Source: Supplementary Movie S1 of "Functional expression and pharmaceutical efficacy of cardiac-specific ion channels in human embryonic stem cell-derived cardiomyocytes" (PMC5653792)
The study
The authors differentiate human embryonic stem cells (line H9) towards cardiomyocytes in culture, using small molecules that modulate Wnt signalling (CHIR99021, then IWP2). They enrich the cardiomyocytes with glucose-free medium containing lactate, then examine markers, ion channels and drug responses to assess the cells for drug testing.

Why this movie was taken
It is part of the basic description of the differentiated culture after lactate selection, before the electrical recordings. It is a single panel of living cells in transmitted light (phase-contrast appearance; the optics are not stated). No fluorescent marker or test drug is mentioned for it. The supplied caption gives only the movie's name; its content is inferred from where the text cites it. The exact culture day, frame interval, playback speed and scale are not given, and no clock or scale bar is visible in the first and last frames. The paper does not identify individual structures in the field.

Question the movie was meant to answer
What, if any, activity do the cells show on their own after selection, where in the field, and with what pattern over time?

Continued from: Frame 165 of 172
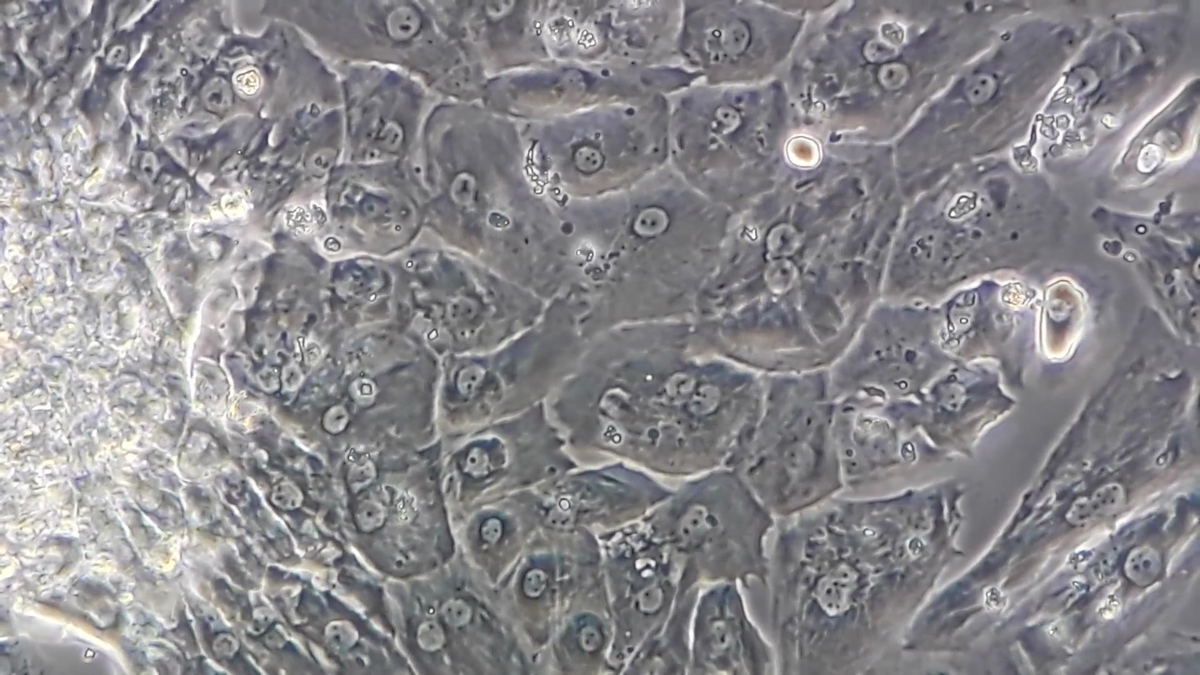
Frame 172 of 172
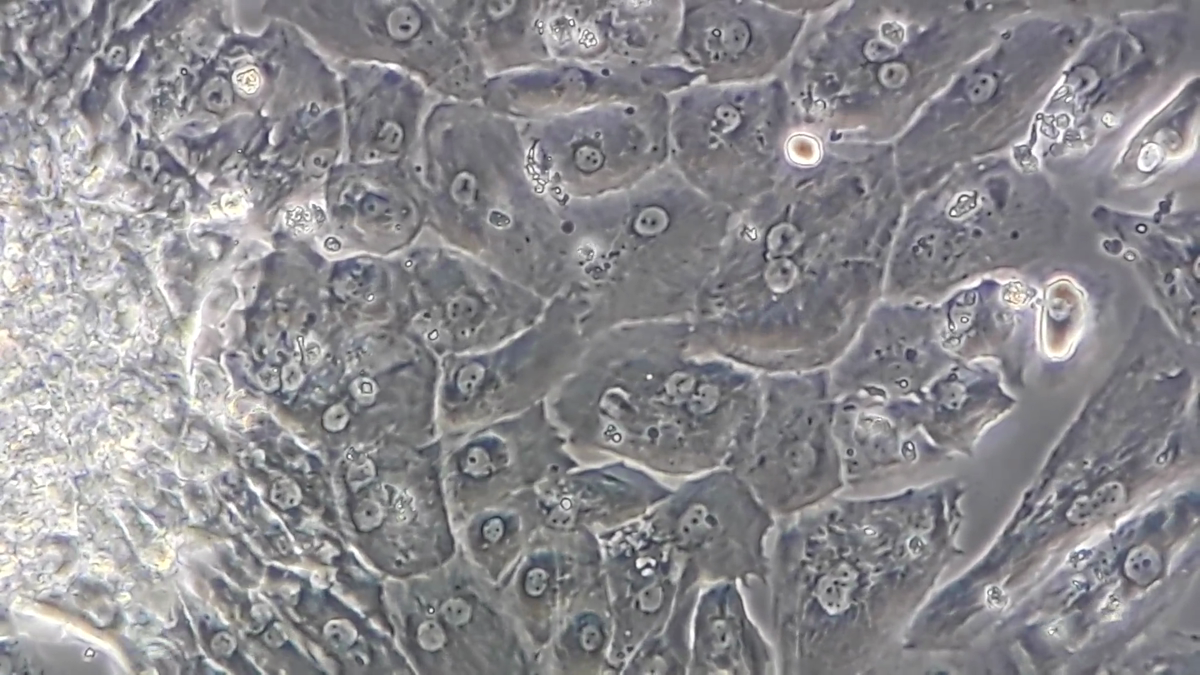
The second contraction is now essentially complete, and the movie ends with the culture returning to rest. In the upper binucleate cell, the shallow folds along the lower edge fade almost entirely and leave both nuclei in nearly flat cytoplasm. The triangular cell near the dense mass loses most of its folds too, and elongated cells below the mass slide back inward from their overshoot to about their resting place. Calcium is probably back near its resting level, with few cross-bridges still attached.

Across the movie, the same sheet cells shortened twice, led by the same cells within a frame or two, and relaxed in the same staggered order, while one smooth neighbour never wrinkled. The dense mass drew its margins together and released them in both beats. No stimulus is described, so this is probably spontaneous beating of coupled cardiomyocytes, perhaps alongside surviving non-muscle cells. One interval of about 104 frames cannot establish regularity or a rate, and the pacemaker site remains unknown.

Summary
Cardiomyocytes derived from human embryonic stem cells can pace themselves: depolarisation admits calcium, calcium lets myosin pull on actin, and gap junctions can spread the signal. This movie shows only the mechanical result. The culture rested until frames 21–22, when several flat-sheet cells and the dense mass began to shorten together. Sheet cells crumpled around their nuclei while their borders stayed almost pinned; the opposite margins of the mass closed by about a quarter of a nuclear diameter. Most cells were fully shortened by about frame 33, held, and relaxed between about 40 and 61; the mass let go around 52. A few cells were slower: the upper binucleate cell peaked only near 48. After a shared rest, the same sequence began again at 125–126, was full in most cells by about 136, and was nearly over by 172. Contraction lasted about 30 frames in most cells, largely because they held it, since fast cells rose in 3–7 frames and fell in about 4–13. One smooth neighbour never wrinkled. No clock is visible, so times are frame numbers only.

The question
The movie answers partly. With no stimulus described, the activity is probably spontaneous beating in both the sheet and the mass, including cells across the cell-free gap, while others stay passive. Frames 33 and 136 show folds in the same cells, which are smooth in frames 1, 100 and 122. The pattern is a fast, nearly shared onset, a hold, and a staggered relaxation whose order repeats. Onsets lie about 104 frames apart in sheet and mass alike. One interval cannot establish regularity, and without a frame interval it gives no rate in beats per minute. The pacemaker site, electrical coupling and cardiac identity of individual cells remain unproven.

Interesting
1. One large smooth cell stays flat between contracting neighbours in both beats. It may be a surviving non-muscle cell or a cardiomyocyte with few myofibrils, and might still conduct. Its passivity is clear; its identity is not. Calcium or voltage imaging, then troponin and connexin 43 staining of the same cell, would tell.

2. Cells on both sides of the gap and the distant dense mass start within about two frames of one another, in both beats. They are probably coupled, perhaps around the gap beyond the field, though coincident pacing is possible with only two beats. I am moderately confident. Wide-field voltage mapping, with gap junctions blocked or the sheet cut, would test this.

3. The mass releases before some neighbouring sheet cells do, and elongated cells at its margin then slide outward past rest before returning, twice. Late-relaxing cells, such as a triangular cell near the mass, may tug on the slackened margin, or the margin may rebound and compress them. The movement is secure, the cause a guess. Calcium imaging with traction force microscopy would separate active pull from passive compression.

